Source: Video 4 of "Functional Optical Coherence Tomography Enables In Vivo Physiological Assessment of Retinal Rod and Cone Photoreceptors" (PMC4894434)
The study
The authors image the retina of living, anaesthetised adult northern leopard frogs (Rana pipiens) with near-infrared OCT, stimulate it with visible light, and map intrinsic optical signals (IOSs), i.e. changes in light reflectance after stimulation. No dye or marker is used.

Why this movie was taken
It is the prolonged-stimulus (500 ms, 532 nm laser) recording, up to 7 s, to compare with a 10 ms flash. It is a single panel, an IOS map of one cross-section (B-scan), with retinal depth running vertically and lateral position horizontally. Colours show reflectance change; no colour key is given, but probably warm colours are increases, blue-cyan decreases and green little or no change. Raw images were taken at 100 Hz; each movie frame is probably an average over 1 s, as in the matching figure. No clock or scale bar is printed; a similar frame size in the paper covers about 200 µm (lateral) × 360 µm (depth).

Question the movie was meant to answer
With a 500 ms stimulus, at which retinal depths does reflectance change, and does this pattern vary over time?

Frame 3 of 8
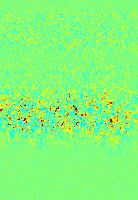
This is a living frog retina in cross-section, with ganglion cells and inner synaptic layers probably uppermost and photoreceptors deeper, against the pigment epithelium and choroid. In vertebrate rods, light isomerises rhodopsin, which activates transducin and then phosphodiesterase; cGMP falls, cation channels close, the cell hyperpolarises and releases less glutamate, and bipolar, amacrine and ganglion cells carry the signal inward. The 532 nm light should drive the abundant rhodopsin rods and some cones. The experiment asks which of these layers change their near-infrared reflectance, and when.

The photoreceptor layer has just switched state. In the two preceding frames every layer was nearly quiet; now this band, probably inner and outer segments, holds all the strong changes, and its average change has risen about threefold across the whole section. So abrupt a start after a quiet baseline suggests that the light arrived between frames 2 and 3, although no mark confirms it. Increases and decreases lie side by side, as expected if small shifts, shortening or swelling in neighbouring segments, or transducin moving on and off disc membranes, alter scattering locally. The inner retina has less than doubled and stays faint, the layers between are quieter still, and tissue beyond the photoreceptors is almost silent. Bright layers also give larger speckle fluctuations, so a sudden small displacement at this moment could mimic part of the pattern.

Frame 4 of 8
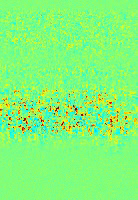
The photoreceptor layer holds its altered state rather than flickering through new ones. Many of the strongest increases, and many neighbouring decreases, stay at the same places in the outer retina from the previous frame to this one. A few increases have appeared or strengthened along the band's inner and outer edges, but the band has not clearly moved or spread to new layers.

This persistence weakens the idea that the pattern is only independent speckle noise. It does not exclude slow tissue movement, and dividing every frame by the same baseline can also keep spots in place. If it is light-evoked, a lasting change fits amphibian rods, in which strong light activates the cascade for seconds. Osmotic swelling or slow protein redistribution in the outer segments could also outlast the electrical response; this map cannot tell them apart.

The inner retina keeps its faint mixed pattern, with no clear delayed wave.

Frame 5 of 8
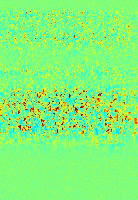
The outer retina's response is still building, and its pattern is also being rearranged. Strong increases cover roughly two-thirds more of the photoreceptor layer than a frame earlier, especially toward its inner edge, where the inner segments or outer limiting membrane probably lie. Only about six in ten of the earlier strong increases persist, whereas most held their places between the previous two frames. New sites are therefore replacing some old ones as well as adding to them. A gradual change in segment length or volume as water moves could do this; so could a small tissue displacement, which would redraw the speckle. The initial photocurrent is too fast to explain it.

The inner retina, faint until now, also strengthens, with scattered strong increases among decreases. A thin intermediate layer, perhaps the outer plexiform layer, rises slightly, while the layers on either side of it stay quieter. Retinal synapses relay signals in well under a second, so if frames are about 1 s apart, this is probably not the signal's first arrival. Sustained firing, or ion and water handling by Müller cells, could contribute. However, movement would also raise changes in all the reflective layers together, and this map cannot exclude it.

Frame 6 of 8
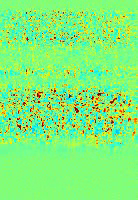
The inner retina now takes a clearer part in the response: strong increases become about seven times as common as in the previous frame, with decreases among them, from its inner surface down to its deeper edge, probably the inner plexiform layer, where many earlier spots persist. The presumed outer plexiform layer, only slightly raised before, now holds a few strong increases. The layers between, probably nuclear, remain quiet. In mice, brief pulses mainly change photoreceptor reflectance, while longer or flickering light can also recruit the inner retina, by an unknown mechanism [PMC9013890]. If this is light-evoked, a gain this slow is unlikely to track synaptic transmission itself. It more probably reflects what sustained activity leaves behind; in mouse inner plexiform layer, a minute of flicker swells Müller cell processes and shrinks the extracellular space [PMC9378592].

The photoreceptors still dominate, with over four-fifths of all strong increases. Some spots have enlarged, and scattered increases now reach the band's outer margin, perhaps near the outer segment tips or pigment epithelium. The response is still growing, with no sign of recovery, but the pattern now only weakly resembles the one at its onset.

That rearrangement, in step with growth in every layer likely to reflect strongly, makes tissue movement a stronger alternative, especially for the inner retina.

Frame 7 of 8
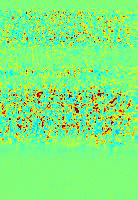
The photoreceptors are still changing, now mainly in the deeper part of their layer. There, a short row of neighbouring sites at the same depth, probably in rod outer segments, has strengthened into marked increases, and decreases around it have deepened. Closer to the inner segments, the strongest sites mostly persist, some slightly enlarged. A row at one depth would fit adjacent outer segments changing length together and shifting a shared reflecting boundary. The direction cannot be read from reflectance: isolated frog (Xenopus) rods shorten by 100-200 nm after bright flashes and return within about 10 s [PMC7384764], while rat rod outer segments expand [PMC11186825]. An equally long row lies nearer the inner segments, so chance alignment of speckle is also likely.

The inner retina gains some decreases and keeps many of its strong increases, so its rise appears to be slowing. The presumed outer plexiform layer is almost unchanged, with the same few sites active. This uneven growth slightly weakens the idea that uniform tissue drift explains everything. No layer is recovering, so whatever alters scattering far outlasts the 500 ms of light, if it is light-evoked.

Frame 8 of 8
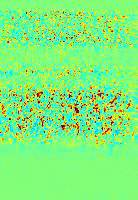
The retina seems to be approaching a plateau: most sites in the photoreceptor layer, in both directions of change, keep their place and strength from the previous frame. The main exception lies deep in that layer, where the row of increases, probably in rod outer segments, persists. One end of the row has enlarged, and the other now reaches further along the depth axis, the direction in which rods lie. A continued length or volume change in a few neighbouring outer segments could do this, but so could speckle shifting with slight movement.

The inner retina and presumed outer plexiform layer hold nearly the same sites with no clear gain, so their earlier rise has levelled off. Video compression repeats most of the empty background from the previous frame, so it may exaggerate the fixity of individual sites, though the halt in growth is seen in every active layer. A steady axial drift would probably have kept altering every reflective layer, so this slightly favours a sustained tissue change, though a displacement that has stopped would look similar. There is no recovery by the end. The two quiet opening frames give a short baseline, but no equally long unstimulated recording is shown here, so the movie shows where and how long reflectance changes, not which mechanism causes it.

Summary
Frog rods and cones convert light into a fall in cGMP, channel closure and reduced glutamate release; bipolar, amacrine and ganglion cells carry the signal inward. This map reports local reflectance, not voltage, so it may also capture shape change, protein movement and ion or water shifts. Layer identities are inferred from depth and agree with the layering in the paper's structural scans. Every layer is nearly quiet in frames 1-2. In frame 3 the presumed photoreceptor layer abruptly holds all the strong changes, increases and decreases intermixed, so the stimulus probably fell between frames 2 and 3; if frames are 1 s apart, the movie then follows about 6 s of response. Most sites persist in frame 4. In frames 5-6 changes multiply there and are partly rearranged, become strong in the inner retina and appear in a thin intermediate layer, probably the outer plexiform layer. Presumed nuclear layers stay quieter. In frames 7-8 the pattern nearly levels off, apart from sites deep in the photoreceptor layer. No layer recovers. Sustained phototransduction and its consequences could explain this, but so could a slow tissue displacement, especially for frames 5-6.

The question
The movie answers partly. Reflectance changes most in the photoreceptor layer, in every frame from 3 to 8. The inner retina changes only faintly in frames 3-4, then clearly in frames 5-8; the presumed outer plexiform layer rises slightly in frame 5 and holds a few strong sites in frames 6-8. Tissue deeper than the photoreceptors stays almost silent. The pattern therefore varies over time: outer retina first, then broader involvement, then near-plateau. In the companion 10 ms recording the photoreceptor layer also switches on in frame 3, but then stays almost level, with its pattern largely kept; the inner retina rises only weakly and never holds strong sites. Longer light is thus associated here with a growing, broader response, although these are single recordings and a shared colour scale is assumed. The quiet opening frames support a light-evoked onset. They do not prove that every later change is light-evoked, and stimulus onset is unmarked, so exact delays remain unknown.

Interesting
First, the inner retina strengthens after the photoreceptor layer is already active (frames 4-6). In mice, longer or flickering light can likewise recruit inner-retinal optical signals [PMC9013890]. Müller cell swelling or sustained neuronal activity could cause this. I am fairly sure of the delay but unsure of its cause. Synaptic blockers and equally long recordings without light would test it. Blocking sodium-bicarbonate cotransport would test Müller swelling better than barium: in mouse retina, bicarbonate removal abolished light-evoked Müller swelling, whereas barium did not reduce the accompanying shrinkage of extracellular space [PMC9378592].

Second, the photoreceptor pattern is rearranged in frames 5-6: few sites from its onset remain recognisable later, while after the 10 ms flash most of the pattern is kept. Outer segments may change length or volume for longer after 500 ms of light; isolated frog rods shorten transiently after bright flashes [PMC7384764]. A displacement between frames would look the same. The row of increases in frames 7-8 is weaker evidence, because speckle can form such rows. Phase-sensitive OCT could measure outer-segment length and its direction of change over repeated trials.

Third, synaptic layers change while the presumed nuclear layers between them stay quiet. Fine neuronal processes may change volume more than cell bodies do, but brighter layers also give larger speckle fluctuations; in the structural scans the quiet layers are indeed the dark ones. The depth pattern is clear; its meaning is uncertain. Normalising to each layer's baseline variability, with matched histology, would test this.

